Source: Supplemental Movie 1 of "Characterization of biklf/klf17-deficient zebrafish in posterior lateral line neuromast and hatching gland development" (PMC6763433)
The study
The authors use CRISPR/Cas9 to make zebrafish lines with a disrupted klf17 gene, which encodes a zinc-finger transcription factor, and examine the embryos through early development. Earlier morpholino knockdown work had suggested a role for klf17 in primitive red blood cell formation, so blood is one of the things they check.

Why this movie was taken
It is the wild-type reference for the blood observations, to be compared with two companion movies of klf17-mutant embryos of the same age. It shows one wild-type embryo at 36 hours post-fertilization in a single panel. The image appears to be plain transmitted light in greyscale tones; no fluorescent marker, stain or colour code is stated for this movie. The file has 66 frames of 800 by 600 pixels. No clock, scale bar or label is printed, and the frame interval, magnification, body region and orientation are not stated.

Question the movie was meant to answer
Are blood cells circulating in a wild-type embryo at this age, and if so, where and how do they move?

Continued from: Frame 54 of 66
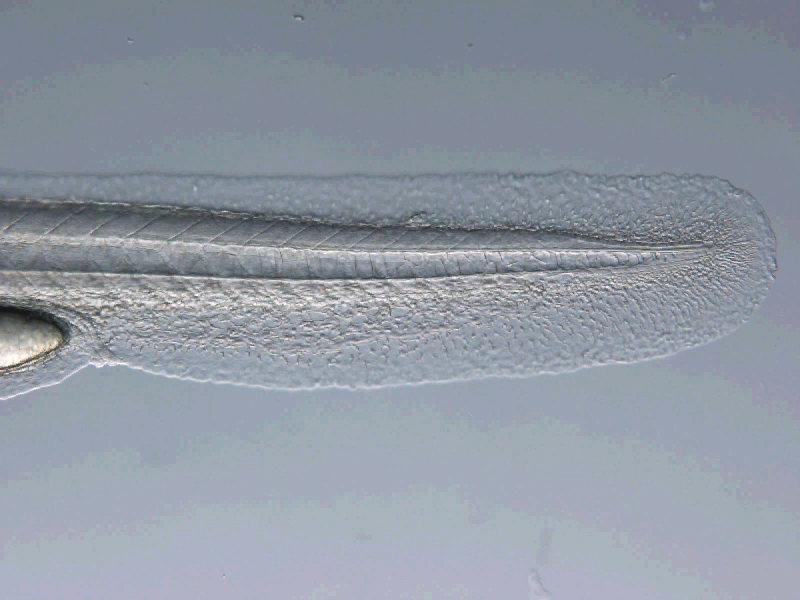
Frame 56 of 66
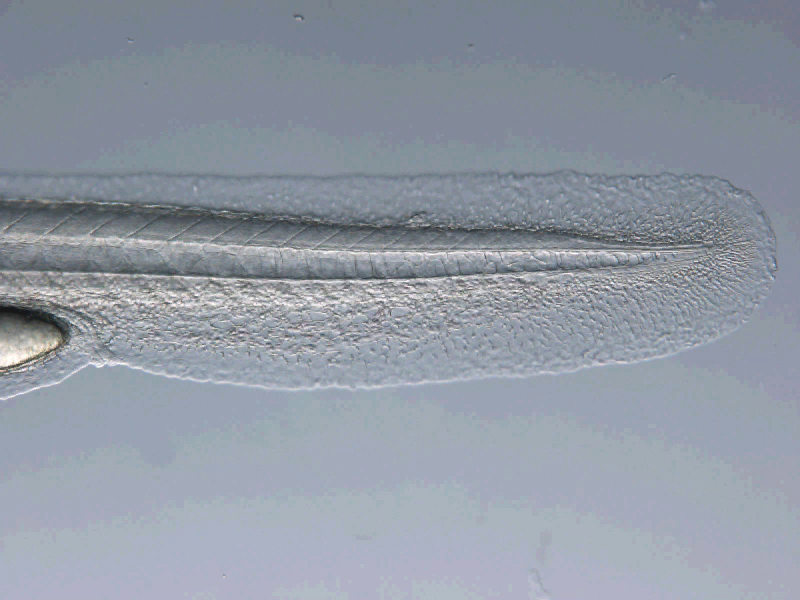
The surge dies away. Arterial red cells slow from about two-thirds to less than half a muscle segment per frame, still toward the tail tip, and the venous return slows with them. In the outermost venous channel the smooth oblique streak breaks up at frame 55 and short, separate flecks take its place by the current frame, because slower cells are no longer smeared along the vessel. Dark flecks also sharpen in the channels just below the clear islands and in the artery.

The larger islands, the notochord cross-walls and the spiky cells at the fin-fold base keep their places, so the tail has not twitched. A streak at each surge and grains between surges fit the same stream of cells changing speed, with no need for a change in how many cells are present.

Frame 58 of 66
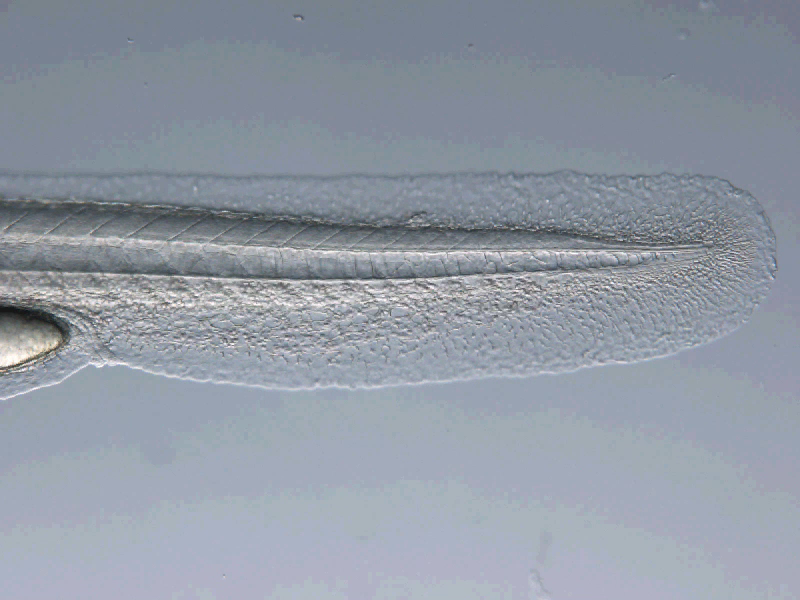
Blood flows through the slowest part of the heartbeat, with no new event. Arterial red cells move tailward by about a third of a muscle segment per frame or a little less, and cells in the venous channels move toward the trunk at a similar pace. At this speed the short dark flecks below the clear islands stay crisp and the outermost channel shows separate grains rather than a streak. The larger islands, the notochord cross-walls and the spiky cells at the fin-fold base keep their outlines. Flow continues forward between beats in both vessels, so there is no stalling.

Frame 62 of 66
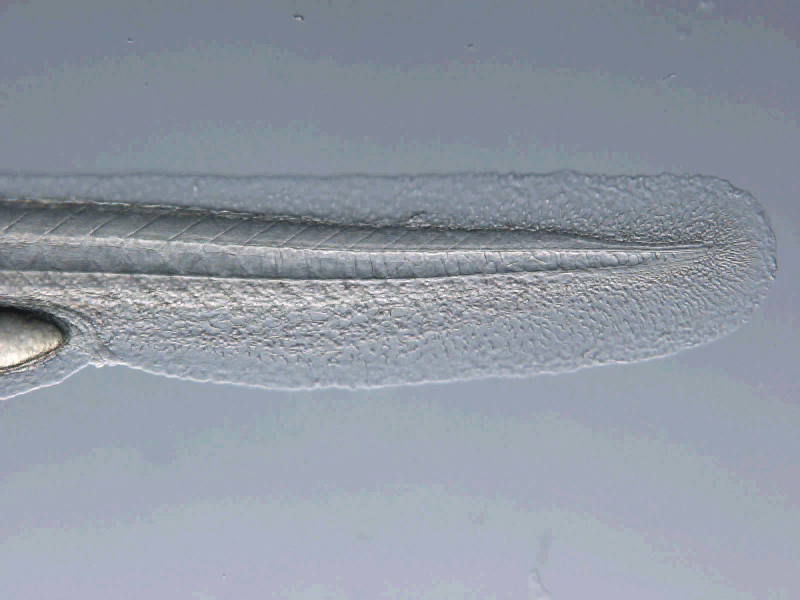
Another complete surge passes. Arterial red cells accelerate tailward after frame 58, cover nearly a full muscle segment between frames 59 and 60, and slow to about half a segment per frame by the current frame. Cells in the venous channels quicken toward the trunk together with them. At the height of the surge the outermost channel beside the ventral fin fold again shows smooth oblique lines, and the artery shows elongated mottling; both break into separate grains as the cells slow.

The larger islands, the notochord cross-walls and the spiky cells at the fin-fold base stay in place. The streak returns along the same path with each surge, so it probably combines fast, smeared cells with the fixed border of the vessel.

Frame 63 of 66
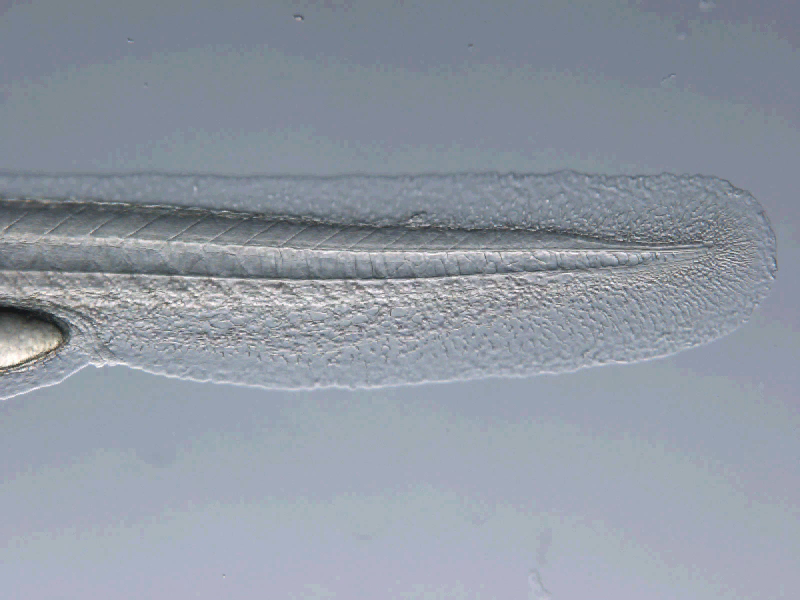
The arterial stream keeps slowing after the surge, with no distinct new event over this single step. Red cells under the notochord advance tailward by about a third of a muscle segment, and cells in the lower venous channels move toward the trunk. The dark mottling in the artery shifts as small groups of cells rather than simply changing shape. The larger clear islands, the notochord cross-walls and the spiky cells at the fin-fold base keep their outlines, so the tail has not twitched.

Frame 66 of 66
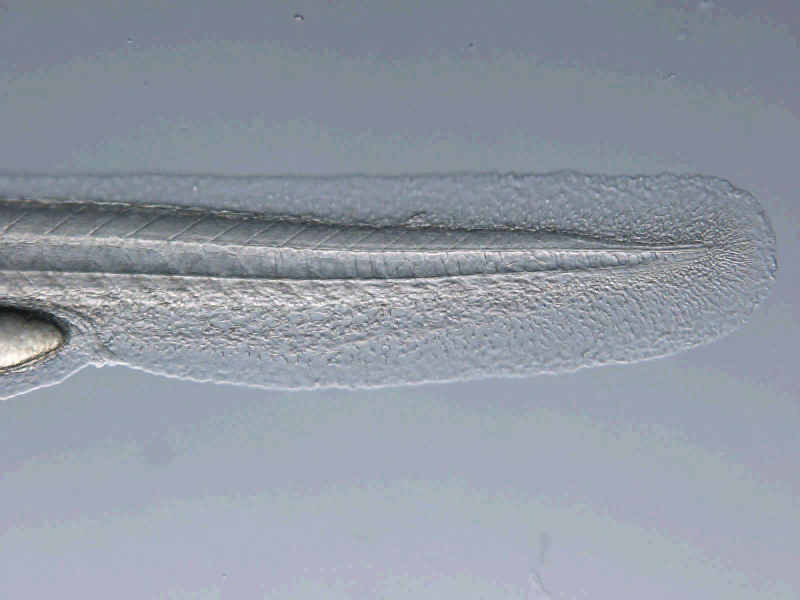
Red cells are still completing the circuit as the movie ends, and the last frame catches a new heartbeat surge. Arterial cells move tailward by about a third of a muscle segment per frame until frame 65, then by about three-quarters in the final step; the venous return quickens with them. The surge smears the flecks in the outermost channel into smoother oblique lines and softens the mottling of the artery. The larger clear islands, the notochord cross-walls and the spiky cells at the fin-fold base stay in place.

Across the movie the whole tail loop is in use. Blood runs tailward in one artery under the notochord, crosses through short connections at the far end of the artery, well short of the tail tip, and returns through a branching venous plexus to the trunk. Eleven surges, about six frames apart, show that flow is driven by a steady heartbeat. No blood pooled and no red-cell traffic appeared between the muscle segments.

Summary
This 36-hour wild-type tail has a working circulation. Red cells stream tailward in the caudal artery just under the notochord, turn back through several short connections well short of the tail tip, and return to the trunk through a branching caudal vein plexus, where channels split around clear islands and rejoin. Flow is already under way in frames 1–4 and never stops. It pulses: eleven surges, starting near frames 4, 10, 16, 23, 29, 35, 41, 47, 53, 59 and 65, come about six frames apart. Arterial cells cover about a quarter of a muscle segment per frame between beats and three-quarters or more at the peak, roughly three segments per beat. The venous stream changes speed only about twofold, as expected when a plexus spreads the pulse. Fast cells smear into streaks at each surge, most plainly in the outermost venous channel (frames 11–12, 54 and 60), and separate into grains as they slow. The tail did not twitch or drift, and blood did not pool. The frame interval and scale are unstated, so absolute speed and heart rate cannot be given.

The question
Yes, blood cells are circulating, and the movie shows where and how. Direction is opposite in the two vessels: tailward in the artery, headward in the venous channels. A dense group of cells can be followed along the artery from frame 17 to 28, and a smaller knot from 40 to 44. At the far end of the artery the average motion runs down and back toward the trunk, so the artery-to-vein turn is supported, though no single cell was followed through it. Two steps (35–36 and 50–51) are about twice too long in both vessels, so a frame is probably missing at each. No red-cell traffic was detected between the muscle segments; sparse flow or flow out of focus is not excluded. The two companion mutant movies also show pulsing vessel contents in the tail, at about 5.6 and 7.2 frames per beat, but these are single embryos with unstated frame intervals, so no difference in heart rate follows. In later work, klf17 single mutants circulated normal numbers of red cells at two days, whereas klf1-klf17 double mutants had fewer (PMC10415360).

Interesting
First, the venous plexus encloses clear islands that stay fixed while cells stream around them. They are very likely the intercapillary meshes of the plexus (PMC10706262), and some may hold stroma of the developing caudal hematopoietic tissue; sclerotome-derived stromal cells populate that tissue by about 38 hours (PMC9977867). I am confident that they are tissue between channels, less sure of their contents. An endothelial reporter with a stromal reporter would show this.

Second, spiky, stationary cells line the ventral fin-fold base, just outside the outermost channel. They could be mesenchymal cells entering the fin, since some of the same sclerotome-derived cells migrate past the plexus to become fin mesenchyme (PMC9977867); macrophages or epidermal outlines are alternatives. Confidence is low. Mesenchyme and macrophage reporters, followed over hours, would distinguish them.

Third, no clearly pigmented melanophores appear in this tail, whereas one of the two companion mutant embryos, given the same age, is densely pigmented and the other is not. Pigment inhibition in some clutches, a pigment mutation in the background, or different true stages could explain this. I am sure of the appearance, not the cause. Rearing records and staged siblings would test it, and it matters for comparing blood flow between the embryos.

